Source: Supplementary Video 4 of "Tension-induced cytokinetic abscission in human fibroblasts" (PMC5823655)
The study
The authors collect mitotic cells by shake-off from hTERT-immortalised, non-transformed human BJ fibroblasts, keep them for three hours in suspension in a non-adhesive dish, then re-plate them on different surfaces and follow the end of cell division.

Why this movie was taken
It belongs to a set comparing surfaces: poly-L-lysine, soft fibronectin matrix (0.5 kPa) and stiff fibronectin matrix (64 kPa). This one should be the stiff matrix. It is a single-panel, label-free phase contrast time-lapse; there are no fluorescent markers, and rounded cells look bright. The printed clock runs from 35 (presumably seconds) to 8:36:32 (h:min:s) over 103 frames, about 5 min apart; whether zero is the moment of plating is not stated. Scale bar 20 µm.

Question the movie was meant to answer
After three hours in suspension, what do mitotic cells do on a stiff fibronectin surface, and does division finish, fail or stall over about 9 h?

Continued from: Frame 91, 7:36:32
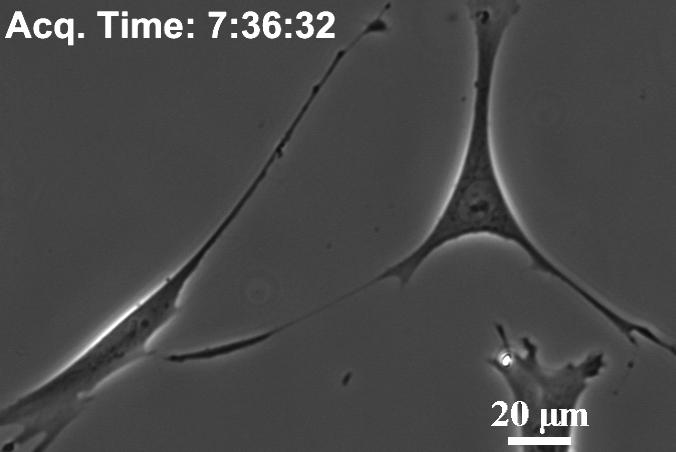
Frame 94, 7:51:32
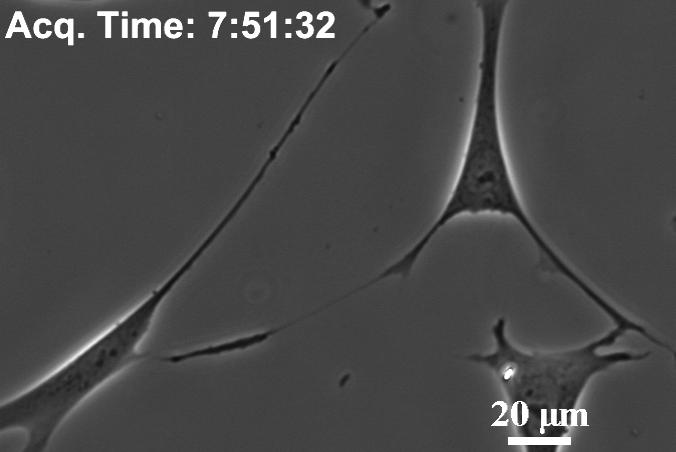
The right daughter commits to its upper front, and its body now follows. Its nucleus moves about 9 µm upward while the cortex between its two lower arms pulls in about 7 µm, flattening from an arch to a slightly scalloped edge. Probably actomyosin is contracting the rear against adhesions that still hold, since both arms thin at their bases without letting go. The stranded tail segment barely moves, so its anchor persists, and no renewed link to the sister is clear.

The left daughter migrates the opposite way, its nucleus advancing roughly 14 µm and its rear shoulder narrowing as the ragged lamella becomes smoother. Beads slide toward the body along the rear thread, while the far clump shifts outward, so that end remains anchored. The nuclei are now about 133 µm apart.

The incoming cell's right protrusion forks by 7:46, and its upper branch meets the right daughter's lower-right arm by 7:51. This is fresh contact between separate cells; phase contrast cannot show whether an adherens junction forms. Its refractile particle moves about 6 µm further inward by 7:41, then stays near the advancing edge.

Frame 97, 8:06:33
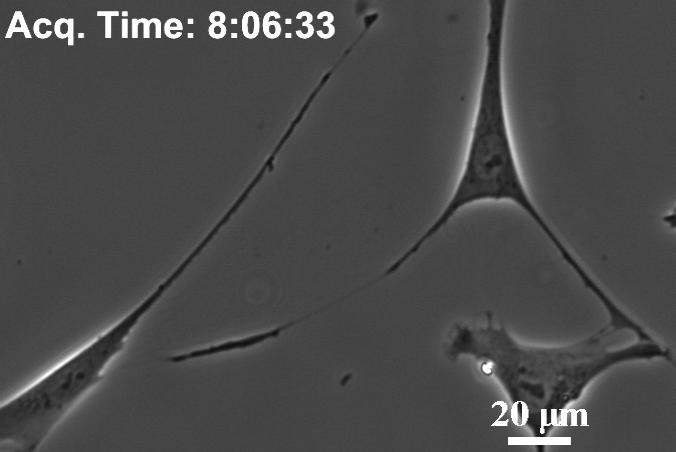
Both daughters now pull harder away from each other, and the left one gives the clearest sign yet that the two are mechanically separate. Its short spike beside the stranded tail segment thins by 7:56 and is gone by 8:01, as the facing edge withdraws into small scallops and opens a gap of about 20 µm. The segment's tip does not recoil, so any touch there carried little load. The left daughter's nucleus advances roughly 14 µm. Its far rear clump slips about 5 µm toward the body, probably the start of weakening adhesion rather than release.

The right daughter's nucleus moves about 6 µm upward and its rear edge smooths into an arch. The side flaps on both lower arms withdraw, but the arms still hold, as expected for contraction against anchored ends. The nuclei are now roughly 150 µm apart.

The incoming cell fuses its two left protrusions into a ruffled lamella while its rear narrows. Its lower right branch also reaches the daughter's arm, enclosing a small gap.

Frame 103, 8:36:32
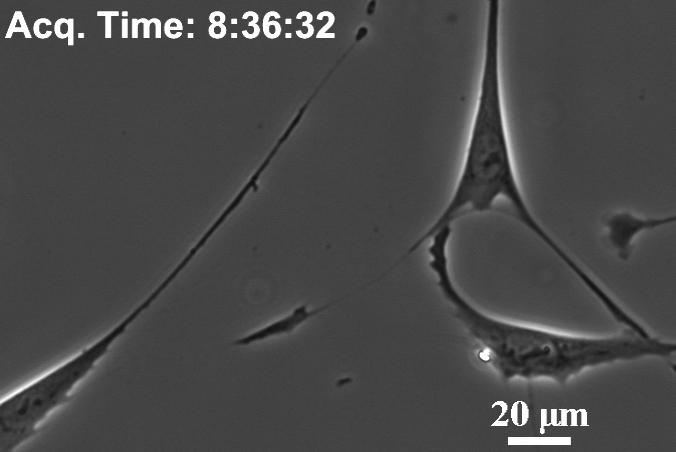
The sisters end the recording as separate, motile fibroblasts, with the right daughter's tail finally letting go. The stranded segment creeps until 8:21, then slips quickly: by 8:36 its tip has moved about 22 µm toward the body and it has shortened to roughly 26 µm. Its distal adhesions have probably failed, with contraction reeling it in along the thread. The right daughter's nucleus stays nearly still, while a thin, pale rim appears between its lower arms, either new protrusion or thinned cytoplasm.

The left daughter travels on toward the field edge, putting the nuclei roughly 160 µm apart. Its rear clump slips another 5 µm, with a second clump behind it.

The incoming cell repolarises: its lamella splits into two processes, the upper one grows to the right daughter's tail base by 8:31, and the lower one and the rear retract. Tail slippage began before this contact, so the contact is unlikely to be its trigger.

Division therefore finished in outline after re-plating, although abscission itself was never resolved.

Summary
In adherent fibroblasts an actomyosin ring divides the cell and ESCRT-III cuts the remaining bridge. Detached BJ cells furrow but cannot recruit ESCRT, and after three hours in suspension most pairs re-plated on fibronectin are pulled apart without a midbody (PMC5058720, PMC6702736). Here a rounded, blebbing cell began to flatten by 8:44 and gained anchored, inward-bowed edges by 26:34. Two granular regions, probably the daughters' nuclear regions, were present early, and the border between them sharpened by about 1:11. From about 1:51 to 3:21 a gap opened along this border as the daughters moved apart, narrowing between 2:26 and 2:56 before reopening. The last visible strands disappeared by 3:31–3:41.

Actin protrusion and actomyosin contraction then probably competed across the remaining adhesions. The left daughter became polarised and migrated away, while the right stayed three-pointed until its upper front won from about 6:56. Tail contacts at 3:51–4:01, 4:36 and about 7:06–7:11 were temporary, and grew across open space. The nuclei ended roughly 165 µm apart. From about 8:21 the right daughter's stranded tail slipped, though a thread still joined it to the body at 8:36.

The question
The movie answers this partly. The cell attached, spread and produced two separate, motile daughters, so division finished in outline, with no sign of failure or a lasting stall. The best evidence is the gap and crossing strands at 3:21, no clear strand by 3:31–3:41, and independent movement from 4:26 to 8:36. Rupture of a bridge by traction is the likeliest route, but a midbody and the final cut were never resolved. The furrow probably formed in suspension, though it is not visible at the start.

The companion recordings fit a need for adhesion and stiffness. On soft matrix the pair widened slowly but was still together at 8:34, and on poly-L-lysine cells stayed rounded or lobed for nearly ten hours. On fibronectin-coated plastic one pair moved apart at about 7:15–7:25. With one pair on each fibronectin surface this is suggestive, not proof, and the stiff substrate here is itself inferred. Many pairs per surface are needed.

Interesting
1. The gap between daughters narrowed from about 6 µm at 2:26 to 3 µm at 2:46–2:56, then widened again by 3:06. If traction breaks the bridge, it may do so by fluctuating pulls rather than steady ones. I am fairly confident of the change, but not of its cause. Traction force microscopy with membrane, septin and midbody labels, with or without myosin inhibition, would test this.

2. The left daughter polarised by about 5:31, while the right held three competing arms with a nearly still nucleus. Unequal inheritance of adhesions or centrosomes could explain this, but so could chance. My confidence is low with one pair. Many sister pairs with paxillin and centrosome labels, some on patterned fibronectin, would decide.

3. Cytoplasm refilled old threads (5:31–6:31, and about 7:11), whereas the tail drained and stranded a thick segment by 7:16. Retained adhesions may make threads reusable tracks. I am confident of the refilling, moderately so of the explanation. Labelled actin and paxillin, plus laser cutting or local myosin inhibition, would test it.

